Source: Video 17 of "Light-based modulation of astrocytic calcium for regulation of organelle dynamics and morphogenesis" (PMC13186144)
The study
The authors use brief or longer mercury-lamp illumination to evoke different calcium patterns in cultured astrocytes, and test how calcium relates to organelle transport and to the growth of astrocyte processes.

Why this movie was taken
It belongs to a set of photobleaching experiments on distal processes, with or without the calcium chelator BAPTA-AM (100 µM, 1 h in the figure legend). Cultured rat cortical astrocytes express mCherry-Rab5a (magenta, early endosomes) and the calcium sensor GCaMP6f (green, brighter when calcium rises). Left ("-"): untreated; right ("+"): BAPTA-AM. The white box in each panel marks the bleached area. Below each is a still, inverted-grey kymograph of the magenta signal, which does not change as the movie plays. The caption calls the left panel "lysosome", but the label and the rest of the caption say Rab5a. Airyscan Fast imaging, one frame per 0.5 s; printed clock from 0 to 147 s. Scale bar 5 µm.

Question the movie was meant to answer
How do early endosomes behave in and around a bleached stretch of astrocyte process, with and without calcium chelation?

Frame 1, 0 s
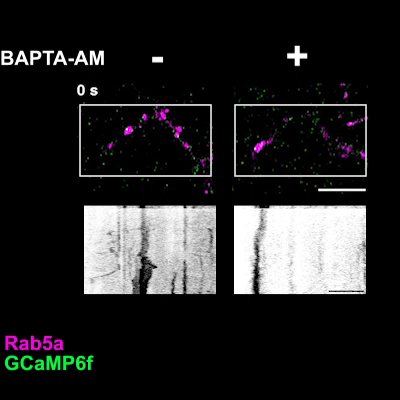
Each panel shows a thin distal astrocyte process carrying early endosomes, the first sorting stations for membrane and receptors taken up from the surface. Rab5a, in its GTP-bound form, sits on their membranes and recruits the effectors for tethering and fusion, so mCherry-Rab5a marks the compartments themselves. From other cells, early endosomes are known to alternate between pauses and short runs along microtubules (PMC3167862), driven by dynein and kinesins. Calcium can influence this through motor adaptors and membrane fusion, and BAPTA buffers such rises inside the cell.

Bleaching destroys mCherry fluorescence without removing the endosomes. Signal that later returns must come from unbleached endosomes moving in or from fresh Rab5a exchanging onto bleached membranes from the cytosol; only a travelling spot would clearly show transport.

The boxed stretches still hold bright endosomes, so this is probably the pre-bleach state. In the untreated process, they are strung along an arching path like stations on a track, some clustered. The BAPTA-loaded process also arches, but its endosomes gather at the two ends: one large elongated cluster, and a second group at the opposite end beside another Rab5a-bearing process, with little between. The two processes therefore start with different endosome arrangements. GCaMP6f gives only scattered specks in both, with no sign of a calcium rise along either process, although so sparse a signal cannot establish resting levels.

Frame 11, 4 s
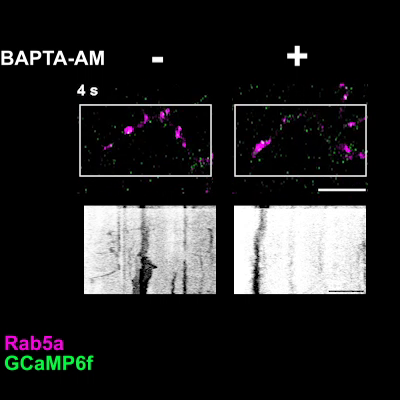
The early endosomes are mostly holding position in both processes, and the boxed stretches have not yet been bleached. The main Rab5a clusters stay bright throughout, which supports the pre-bleach reading. In the untreated process, the endosomes along the arch shift and change outline by only a fraction of a micrometre. A motor run at about 1 µm/s, typical of dynein or kinesin in other cells, would have carried one several micrometres in this time. Most are therefore probably paused, tethered or caught between opposing motors, with small jostling inside clusters that may be single vesicles touching and separating.

The large cluster in the BAPTA-loaded process also stays put. Endosomes are thus largely stationary with or without chelation, and so short a baseline cannot reveal a calcium effect on transport. GCaMP6f specks come and go from frame to frame without a sustained rise along either process, so no calcium event is detectable here.

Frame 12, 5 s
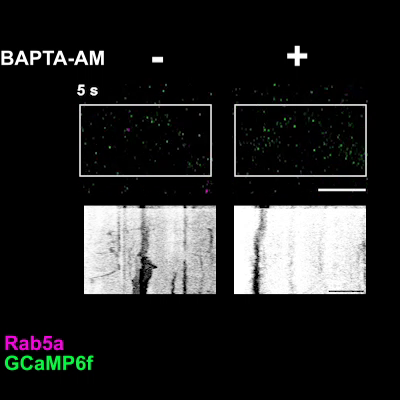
The endosomes in both boxed stretches have lost nearly all their mCherry-Rab5a signal within about a second, which marks the bleach. Clusters that had been holding still vanish together and in place, too fast and too uniformly for motors to have carried them away or for Rab5a to have left its membranes. The endosomes are therefore probably still there but dark, still carrying Rab5a with a destroyed fluorophore.

In the untreated process, a faint speck persists where the brightest cluster sat, so a little unbleached Rab5a probably remains, and a spot just outside the box survives. In the BAPTA-loaded field, the endosomes just above the box also disappear, perhaps because the bleaching light spread beyond it, leaving few visible endosomes nearby to supply fresh signal.

GCaMP6f specks remain along both processes without a clear rise beyond earlier flicker, so the bleach evokes no detectable calcium response yet. Recovery can now be followed from a nearly dark start.

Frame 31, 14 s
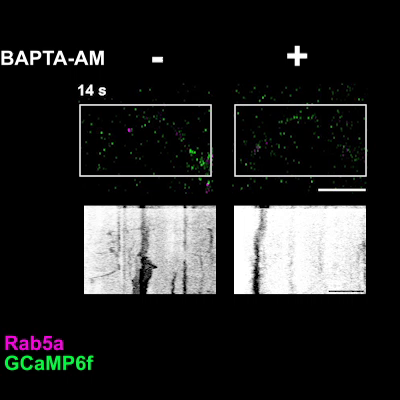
The bleached endosomes are beginning to regain a little Rab5a signal, mostly where endosomes sat before the bleach. In the untreated process, the surviving speck at the former main cluster stays put and flickers, ending slightly stronger, and faint Rab5a reappears along the descending arm of the arch. In the BAPTA-loaded process, weak, intermittent specks appear at the site of the large cluster. This supports the idea that the endosomes stayed in place, dark. Fresh Rab5a probably exchanges onto them from the cytosol, where in other cells GDI carries the inactive protein between membranes, and such exchange seems not to be abolished by chelation.

The endosome just outside the untreated box shifts only slightly, and faint Rab5a gathers at the nearby edge. Some unbleached endosomes may be entering there, but no spot can be tracked inward.

GCaMP6f near that edge brightens, fades and brightens again, with no counterpart under BAPTA. Brief local calcium rises are possible, but the sparse signal cannot separate them from flicker.

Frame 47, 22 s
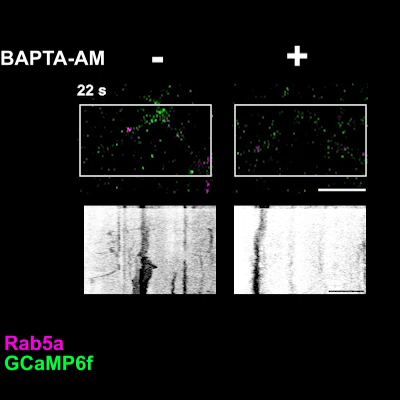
The untreated process probably produces a brief, local calcium rise at the crest of its arch. GCaMP6f there was only scattered specks at 21 s, but by 22 s it forms a dense patch about 3 µm across that reaches just beyond the bleached box. The edge patch seen earlier has meanwhile flickered and thinned, so the two look like separate microdomains rather than one tracked wave. In other astrocytes, such events arise from ER release through IP3 receptors or from entry across the plasma membrane. No comparable patch forms under BAPTA, as buffering would predict, though this one is still new.

Rab5a keeps returning weakly along the untreated arch: the main speck stays put, and signal reappears at the crest from about 16 s, before the calcium patch, so this rise cannot have started that recovery. In the BAPTA-loaded process, the former large cluster also regains faint, intermittent Rab5a in place. No spot can be followed moving inward, so cytosolic exchange remains the likelier source.

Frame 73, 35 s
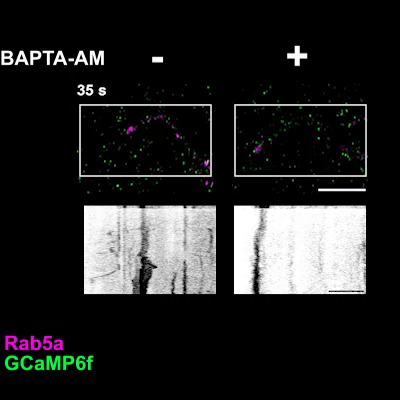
The untreated process ends its calcium event very quickly: the dense GCaMP6f patch at the arch crest has already dispersed by 23 s, so it lasted about half a second to a second. Later specks there never regain that density, although a weaker gathering appears at 30 s. Such a short life fits a local microdomain cleared by diffusion, buffering and pumps. GCaMP6f keeps clustering intermittently near the box edge, but a looser cluster also appears under BAPTA at 31 s, so these later edge clusters are hard to call calcium rises.

Rab5a recovery continues on both sides. The main untreated endosome cluster brightens and widens without leaving its site, while signal builds on the descending arm and, by 35 s, forms a broken line over the crest. The former BAPTA cluster also strengthens, and late in this interval begins to shift slowly away from the crest, by a fraction of a micrometre. Mostly stationary regrowth again favours exchange from the cytosol, probably with some fusion of small carriers. Near the untreated edge, the endosomes rearrange and one spot inside becomes brighter, but no inward path is resolved. The untreated process recovers more sites, yet it began with more, so this alone cannot show a calcium effect.

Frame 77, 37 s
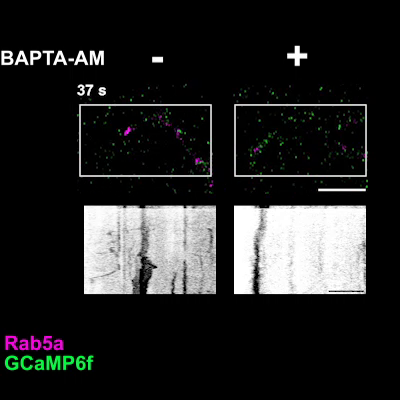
An early endosome in the untreated process now appears to travel into the bleached stretch, giving the first reasonable sign of recovery by transport. Over about 2 s, the bright Rab5a spot just inside the box edge moves roughly 1 µm up the descending arm, creeping at first and covering most of that distance in the last second. Directed motion of just under 1 µm/s suits a dynein- or kinesin-driven run, although flicker among neighbouring endosomes leaves its identity slightly uncertain and the microtubule polarity is unknown.

The other untreated endosomes mostly hold their sites: the main cluster only shifts and changes outline, while Rab5a at the crest briefly concentrates into a spot, then breaks up again. Exchange therefore probably still feeds these sites. Under BAPTA, the former cluster stays in place and no travelling endosome is evident. GCaMP6f specks line parts of both processes by 37 s, so the run cannot be tied to a calcium rise.

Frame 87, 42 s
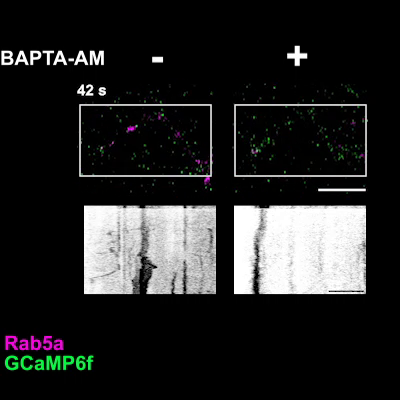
The main endosome cluster in the untreated process now probably releases an endosome that travels out along the far arm. The cluster grows a tail at 38 s, and a Rab5a spot leaves its outer end and covers about 2 µm by 41 s, at roughly 0.7 µm/s. That pace suits a dynein- or kinesin-driven run. The spot nears a second, dim endosome that appears from 39 s and holds its place, so the far arm is being supplied partly by transport from a recovered cluster inside the bleached stretch. Exchange from the cytosol may supply the stationary spot.

The main cluster itself only reshapes and shifts about half a micrometre. Rab5a at the crest gathers into a compact spot from 39 s to 41 s, then breaks up again. The endosome that ran inward from the box edge has not continued: Rab5a holds near its stopping point and dims by 42 s, as expected of a short run ending in a pause. Just outside the box, another endosome brightens and creeps roughly half a micrometre toward the edge.

GCaMP6f gathers densely beside this edge at 38 s, then thins, possibly another local calcium rise, but looser clusters also form under BAPTA. There, the former cluster keeps sliding slowly away from the crest, at a few hundredths of a micrometre per second, with no endosome seen to leave it.

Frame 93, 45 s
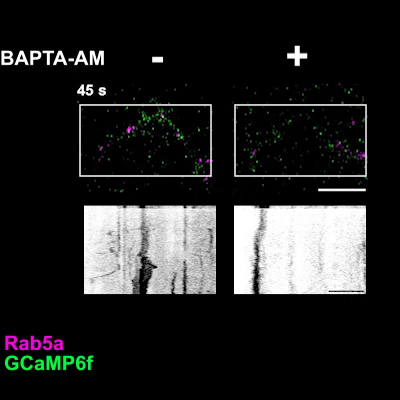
The untreated process probably fires a second local calcium rise at the crest of its arch. GCaMP6f there stays sparse until the last half second, then abruptly forms a dense patch about 3-4 µm across that extends just beyond the bleached box. It occupies the same place as the 22 s event, which makes chance flicker less likely and suggests a recurrent microdomain, perhaps a cluster of IP3 receptors or a membrane entry site that recovers between openings. BAPTA-loaded GCaMP6f shows no comparable patch, as buffering would predict, although one field cannot prove it.

Transport on the far arm precedes this rise: one endosome holds its site while another draws away from it, about 1 µm further outward by 44 s. This probably continues the movement out of the main cluster, although the two spots meet and their identities could be exchanged. Rab5a was also already back at the crest and down the descending arm. Those endosomes and the main cluster largely hold their sites, and the endosome just outside the box reaches its edge and dims. Under BAPTA, the former cluster remains weak, while Rab5a gathers intermittently at the opposite end of the box, showing that some recovery there continues despite chelation.

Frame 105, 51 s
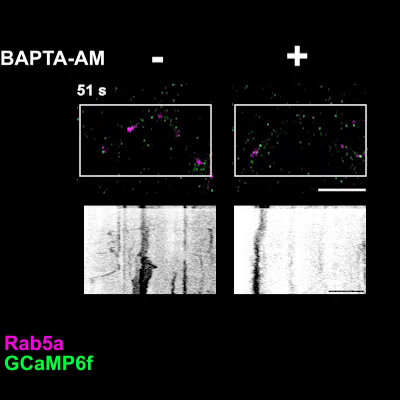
The untreated process clears its second calcium rise as quickly as the first: the dense GCaMP6f patch at the arch crest lasts only about a second and has broken into scattered specks during 46 s. As the crest empties, GCaMP6f briefly lines both arms, which suggests that some calcium spread along the process rather than staying at its source. Diffusion, buffers and pumps could remove a small local rise this quickly, but so brief a signal keeps the event tentative.

Its endosomes show no clear response. The main Rab5a cluster stays put with small shape changes, and no endosome starts a traceable run from the crest. Rab5a there remains visible as a flickering spot, much as it gathered before this rise. The descending arm briefly fills with a broken line of Rab5a around 48 s, then thins, while endosomes near the box edge end in a tighter group, probably by local jostling or tethering.

Under BAPTA, the former large cluster strengthens again by 51 s with little further movement. Recovery of resident endosomes thus continues despite chelation, consistent with cytosolic Rab5a exchange.

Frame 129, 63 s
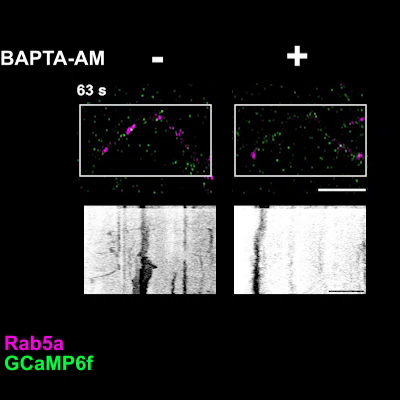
The untreated process probably fires a third brief calcium rise at 52-53 s, and a wider one: GCaMP6f brightens across the arch crest and then down the descending arm past the box edge, and falls back to scattered specks by 54 s. Its return to the crest strengthens the idea of a recurrent calcium source, now perhaps spreading or coinciding with activity at the edge. However, a smaller GCaMP6f patch appears beside the former cluster under BAPTA at the same time, so the contrast with chelation is less clean than earlier notes suggested.

An endosome on the untreated far arm then makes a short trip out and back. Its Rab5a spot moves about 1 µm outward from its usual site between 58 and 60 s, then returns by 62 s at roughly 0.6 µm/s and is bright there at 63 s. Opposing motors on one endosome could produce this, and the return shows that the site can recapture an endosome. The movement starts some 5 s after the calcium rise, so nothing links them directly. The main cluster lengthens slightly along the process. The endosome group inside the edge fades, returns, then largely disappears; it may have left or dimmed, as no exit path is resolved.

Under BAPTA, the former cluster stays compact and nearly stationary while endosomes at the opposite end strengthen, so recovery continues despite chelation.

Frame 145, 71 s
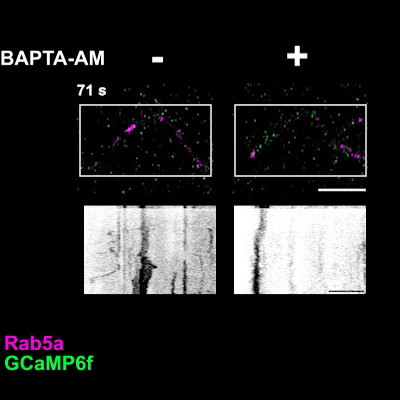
The endosomes on the untreated arch's far arm probably split and send one part outward, while the main cluster stays anchored and bright. A compact Rab5a spot there fades from about 66 s, looks elongated by 70 s, and then separates into two. The outer part runs just over 1 µm away from the main cluster in about 2 s, roughly 0.5 µm/s, and another speck lies closer to the main cluster at 71 s. An endosome may have been stretched and divided by opposing motors, but two carriers that had been touching would look the same.

Just inside the opposite edge, Rab5a reappears by 65 s and peaks in a tight group at 67 s, as a spot outside the box is lost. This probably includes an unbleached endosome entering, though its path is unresolved. It also makes dimming or local movement likelier than permanent departure for the group that faded at 63 s.

Under BAPTA, the former cluster flickers in place while endosomes near the other end form a short line along the process, so they still redistribute locally. GCaMP6f shows no dense patch in either process, so nothing ties these changes to a calcium rise.

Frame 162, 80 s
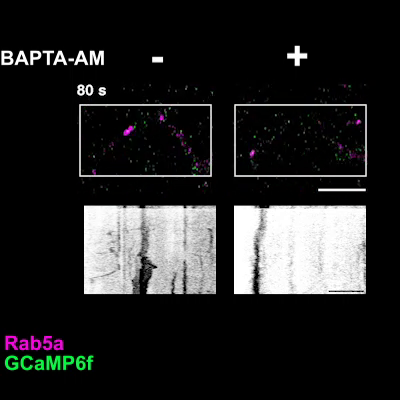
An early endosome on the far arm of the untreated arch probably makes another two-way trip. The Rab5a spot farthest from the main cluster returns almost 1 µm toward it soon after 71 s and pauses there until about 77 s. It then reverses, covering roughly 1.5 µm outward by 80 s at about 0.6 µm/s. In other cells, such reversals come from dynein and kinesin sharing one endosome, and the two motors alone can reproduce runs, pauses and reversals on artificial vesicles (PMC10662051). Here the motors and microtubule polarity are unknown, and flicker leaves some doubt about its identity.

The main cluster stays anchored but looks brighter and often two-lobed, as if endosomes are docking without fully merging.

GCaMP6f gathers near the opposite box edge around 77 s, but that is over 10 µm from the run, and BAPTA-loaded GCaMP6f clusters similarly, so calcium cannot be linked to the reversal.

Under BAPTA, the former cluster flickers in place and endosomes at the other end regroup and dim without a traceable run.

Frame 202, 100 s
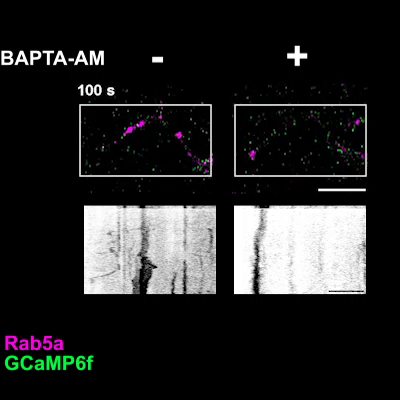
The far-arm endosome of the untreated process runs back and joins the main cluster, the fastest candidate run so far. After its outward trip, a Rab5a spot travels over 3 µm toward the cluster between about 81 and 83 s, near 1.7 µm/s, and ends as a tail on the cluster's outer end. Such speed fits a motor-driven run, and docking or fusion of the arriving endosome is probably one way this cluster regains Rab5a.

The main cluster then stops being a compact station and spreads along its track toward the arch crest. It lengthens from about 1.4 µm to 2.6 µm, trailing specks up to the crest by 93 s. At 100 s a distinct Rab5a lobe lies about 1.5 µm crestward while the original site stays bright. This supports the idea that the cluster holds several endosomes. One or more are probably being pulled out by motors, or a shared tubule is stretching against its anchor; local recruitment of fresh Rab5a could also add signal. Averaging less than 0.1 µm/s, this is far slower than the run that preceded it.

Farther along, endosomes on the descending arm brighten and condense into a compact spot without a traceable arrival. Under BAPTA, the former cluster flickers but neither spreads nor divides. GCaMP6f forms no dense patch in either process, so the spreading has no visible calcium trigger, and one cluster per condition cannot establish a chelation effect.

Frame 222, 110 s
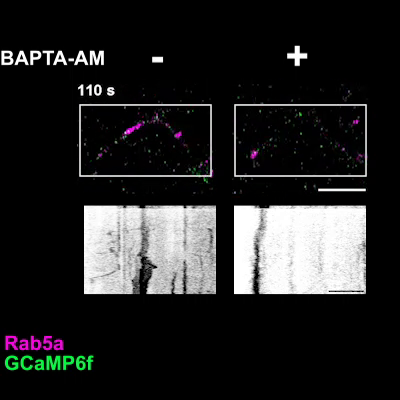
The untreated process does not complete the separation suggested at 100 s. The crestward end of the main cluster reaches furthest at about 102 s, then draws back by some 0.7 µm, so that by 107 s the two Rab5a lobes form one continuous rod that keeps its place through 110 s. The retreat suggests endosomes that are still tethered, or a shared tubule that recoils; new Rab5a filling a gap would not pull the end inward.

The crest endosome meanwhile leaves its long-held site. From about 103 s its Rab5a spot slides down the descending arm, slowly and dimming on the way, and lies almost 1 µm along by 110 s. At roughly 0.1 µm/s this is much slower than an uninterrupted motor run, so drag or a tug-of-war is likely. The descending-arm endosome ahead of it stays put. On the far arm, another Rab5a spot holds still from about 97 s, then moves just under 1 µm outward after 106 s.

GCaMP6f gathers again at the crest for about half a second at 107 s, probably another local calcium rise, but after the slide and the recoil had begun. It also gathers loosely beside the box edge by 110 s. Under BAPTA, no similar crest patch forms; the former cluster flickers in place and no endosome makes a clear run.

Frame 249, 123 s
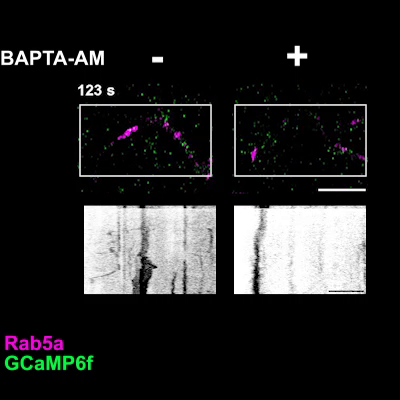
An early endosome on the untreated arch's far arm keeps travelling outward, which strengthens the tentative creep noted at 110 s. Its Rab5a spot covers just over 1 µm from 110 to 116 s, about 0.2 µm/s, and is lost by 121 s after nearing the box edge. The untreated kymograph has a matching slanted track late in the recording. This pace suggests a motor run slowed by pauses or drag, although the spot may have dimmed rather than left.

The endosome that slid from the crest comes to rest by about 113 s, roughly 1.3 µm short of the descending-arm endosome. It stays there and from about 117 s condenses into a clear second Rab5a spot. It has thus changed station by just over 1 µm, probably by slow motor pull followed by new tethering.

The main endosome cluster also shifts outward, by about 0.6 µm over 13 s. Both ends move and its length barely changes, as if linked endosomes slide together under weak net pull. Its anchoring is therefore looser than earlier notes implied.

GCaMP6f specks line the crest and descending arm at 123 s, too sparsely to call a calcium rise. Under BAPTA, the former cluster elongates in place and endosomes opposite regroup without a clear run.

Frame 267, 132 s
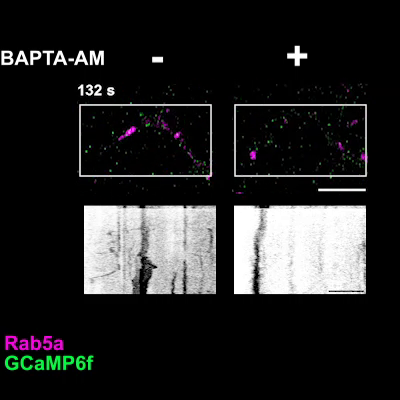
The early endosomes in the untreated process settle back into holding their places. The main cluster's outward slide stops: both of its ends stay put to within about 0.2 µm over 9 s, so the endosomes are probably tethered again, or pulled equally by opposing motors.

The descending-arm endosome also keeps its site. Its neighbour toward the crest looks compact, breaks into specks at 128 s, re-forms at the same place by 129 s and is diffuse again at 132 s. This suggests a small endosome group that loosens and regroups, though signal this weak could simply be flickering. The untreated kymograph has two nearly vertical late tracks about 1.6 µm apart, matching this pair and supporting residence rather than passage.

Under BAPTA, the former cluster returns from its elongated shape to a compact one, while Rab5a strengthens near the opposite edge without a traceable arrival. GCaMP6f gathers only loosely near the edge of either process, so neither shows a convincing calcium rise, and the pause has no visible calcium cue.

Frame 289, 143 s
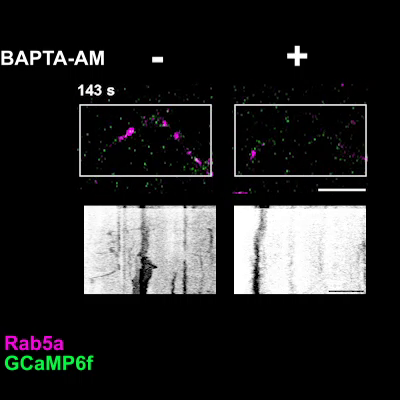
The untreated process keeps its main early endosomes in place while new Rab5a-bearing ones gather near the box edge. Rab5a there forms only a thin line at first. By 140 s a brighter spot has appeared less than 2 µm up the descending arm, a second lies nearer the edge at 141 s, and by 143 s an elongated spot and a companion line the arm. Unbleached endosomes are probably entering from outside, where a bright spot persists, but no path is resolved and local Rab5a recruitment remains possible.

The crest-side neighbour of the descending-arm endosome breaks up again but re-forms at the same site and stays compact from 138 s, favouring a resident group. The main cluster shortens, extends and looks two-lobed within seconds around a fixed crestward end, as linked endosomes jostling on a tether might.

GCaMP6f gathers loosely at the edge at 143 s, after the endosomes appeared there, so it cannot have prompted them. Under BAPTA, the former cluster stays put and slims, while Rab5a opposite fades, so its earlier strengthening was transient.

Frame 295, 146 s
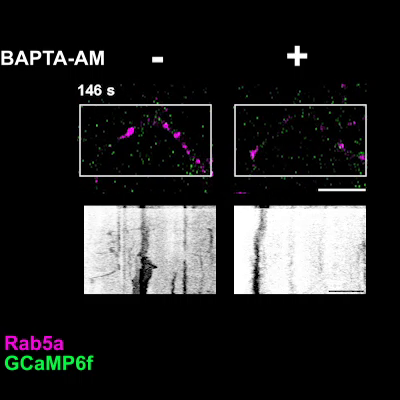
The untreated process ends its recovery with early endosomes strung along the descending arm again, nearly all at sites they already held. The main cluster, the crest-side neighbour and the descending-arm endosome stay within about 0.3 µm. The endosome below them keeps its place from 143 s, brightens around 145 s, then by 146 s has a second Rab5a spot about 0.6 µm crestward. It may have begun to stretch or divide under motor pull, but one frame cannot exclude flicker. Endosomes inside the box edge crowd together, then thin to a smaller spot, without a traceable entry or exit.

Under BAPTA, the former cluster stays put, while Rab5a opposite returns to compact spots; the fading I called transient at 143 s was probably flicker of resident endosomes. GCaMP6f remains sparse in both.

Recovery has been mostly stationary in both processes, favouring Rab5a exchange. The candidate runs occurred only in the untreated one, which suggests, but cannot prove, calcium-dependent transport.

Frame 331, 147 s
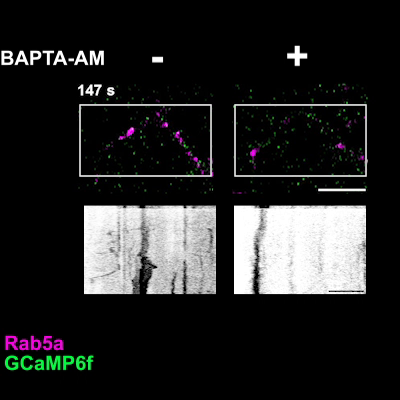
The untreated process ends with one more possible short endosome movement among otherwise resident endosomes. The second Rab5a spot seen at 146 s is gone from its place, and a spot now touches the descending-arm endosome about 0.7 µm further crestward. If they are the same, a small carrier may have separated from its neighbour and run to dock at the next station at roughly motor speed. A single step cannot exclude one spot dimming while another brightens.

The main cluster stays fixed, but its thin outward tail now ends in a small spot, perhaps a tubule pinching or a smaller tethered endosome. Under BAPTA, the former cluster rounds up in place and the endosome opposite holds its site. GCaMP6f stays sparse in both processes, so no calcium rise accompanies these changes.

The recording then holds on its last image, so this stillness says nothing about the endosomes, and the untreated docking or splitting remains unresolved.

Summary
Early endosomes sort internalised membrane and receptors, and Rab5a cycles between their membranes and the cytosol while motors intermittently move them. In both astrocyte processes the endosomes barely moved before the bleach, then lost most mCherry-Rab5a signal at about 5 s. Faint Rab5a returned by 14 s, mostly at or near earlier endosome sites, probably through cytosolic exchange; in other cells most endosomal Rab5 is exchangeable (PMC8106955). Transport then added to this in the untreated process. One endosome entered from the edge at 35-37 s, another left the main cluster along the far arm at 38-41 s, and far-arm endosomes moved out and back at 58-62 and 71-83 s, the last joining the main cluster at about 1.7 µm/s. The main cluster stretched until about 102 s, recoiled, then shortened. The crest endosome slid to a new station from 103 to 113 s, and a far-arm endosome moved outward from 106 s. Brief GCaMP6f patches at the crest at 22, 45, 53 and 107 s may be local calcium rises. Under BAPTA, the main cluster also recovered, but slid almost 1 µm between about 25 and 60 s before becoming nearly stationary.

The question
Partly answered. Most endosomes in both processes are resident, and Rab5a returns despite chelation (compare 0, 35, 63 and 147 s). Late in the recording, displayed Rab5a in the box had regained roughly 60% of its bleached signal without BAPTA and about a quarter with it; display scaling makes these figures approximate. The untreated process adds several short runs, reversals and cluster stretching, whereas under BAPTA the cluster slid slowly and other endosomes regrouped, without a traceable fast run. In the companion DMSO recording, endosomes still run several micrometres into the bleached stretch. This fits calcium-supported motility but cannot prove it: there is one process per condition, the starting endosomes differ, and the signal flickers. Exchange and arrival of dim carriers remain hard to separate, and no movement could be tied to a calcium rise.

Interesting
1. Rab5a repeatedly returns to the same sites. The main untreated cluster and the crest and descending-arm endosomes reappear within a fraction of a micrometre of their pre-bleach positions, though the crest endosome later changes station. These may be tethered sorting stations that can release and recapture endosomes. Confidence is moderate. Label a second endosomal protein outside the bleached spectrum, together with microtubules and actin, then disrupt each cytoskeleton.

2. The untreated crest repeatedly produces GCaMP6f patches lasting about 0.5-1.5 s, possibly from a fixed calcium source; the 45 s event also briefly lined both arms. Confidence is low to moderate, because the signal is sparse and a smaller patch appeared under BAPTA at 53 s. Image a membrane-targeted calcium sensor faster, without bleaching, with IP3-receptor block or external calcium removed.

3. The main untreated cluster releases an endosome at 38 s, receives one at 83 s, lengthens, looks two-lobed at 100 s, and recoils by about 0.7 µm by 107 s. Its endosomes may be linked by a tubule pulled by opposing motors. Confidence is moderate for the movements and low for their mechanism. Use super-resolution membrane imaging or correlative electron microscopy, with acute dynein or kinesin inhibition.

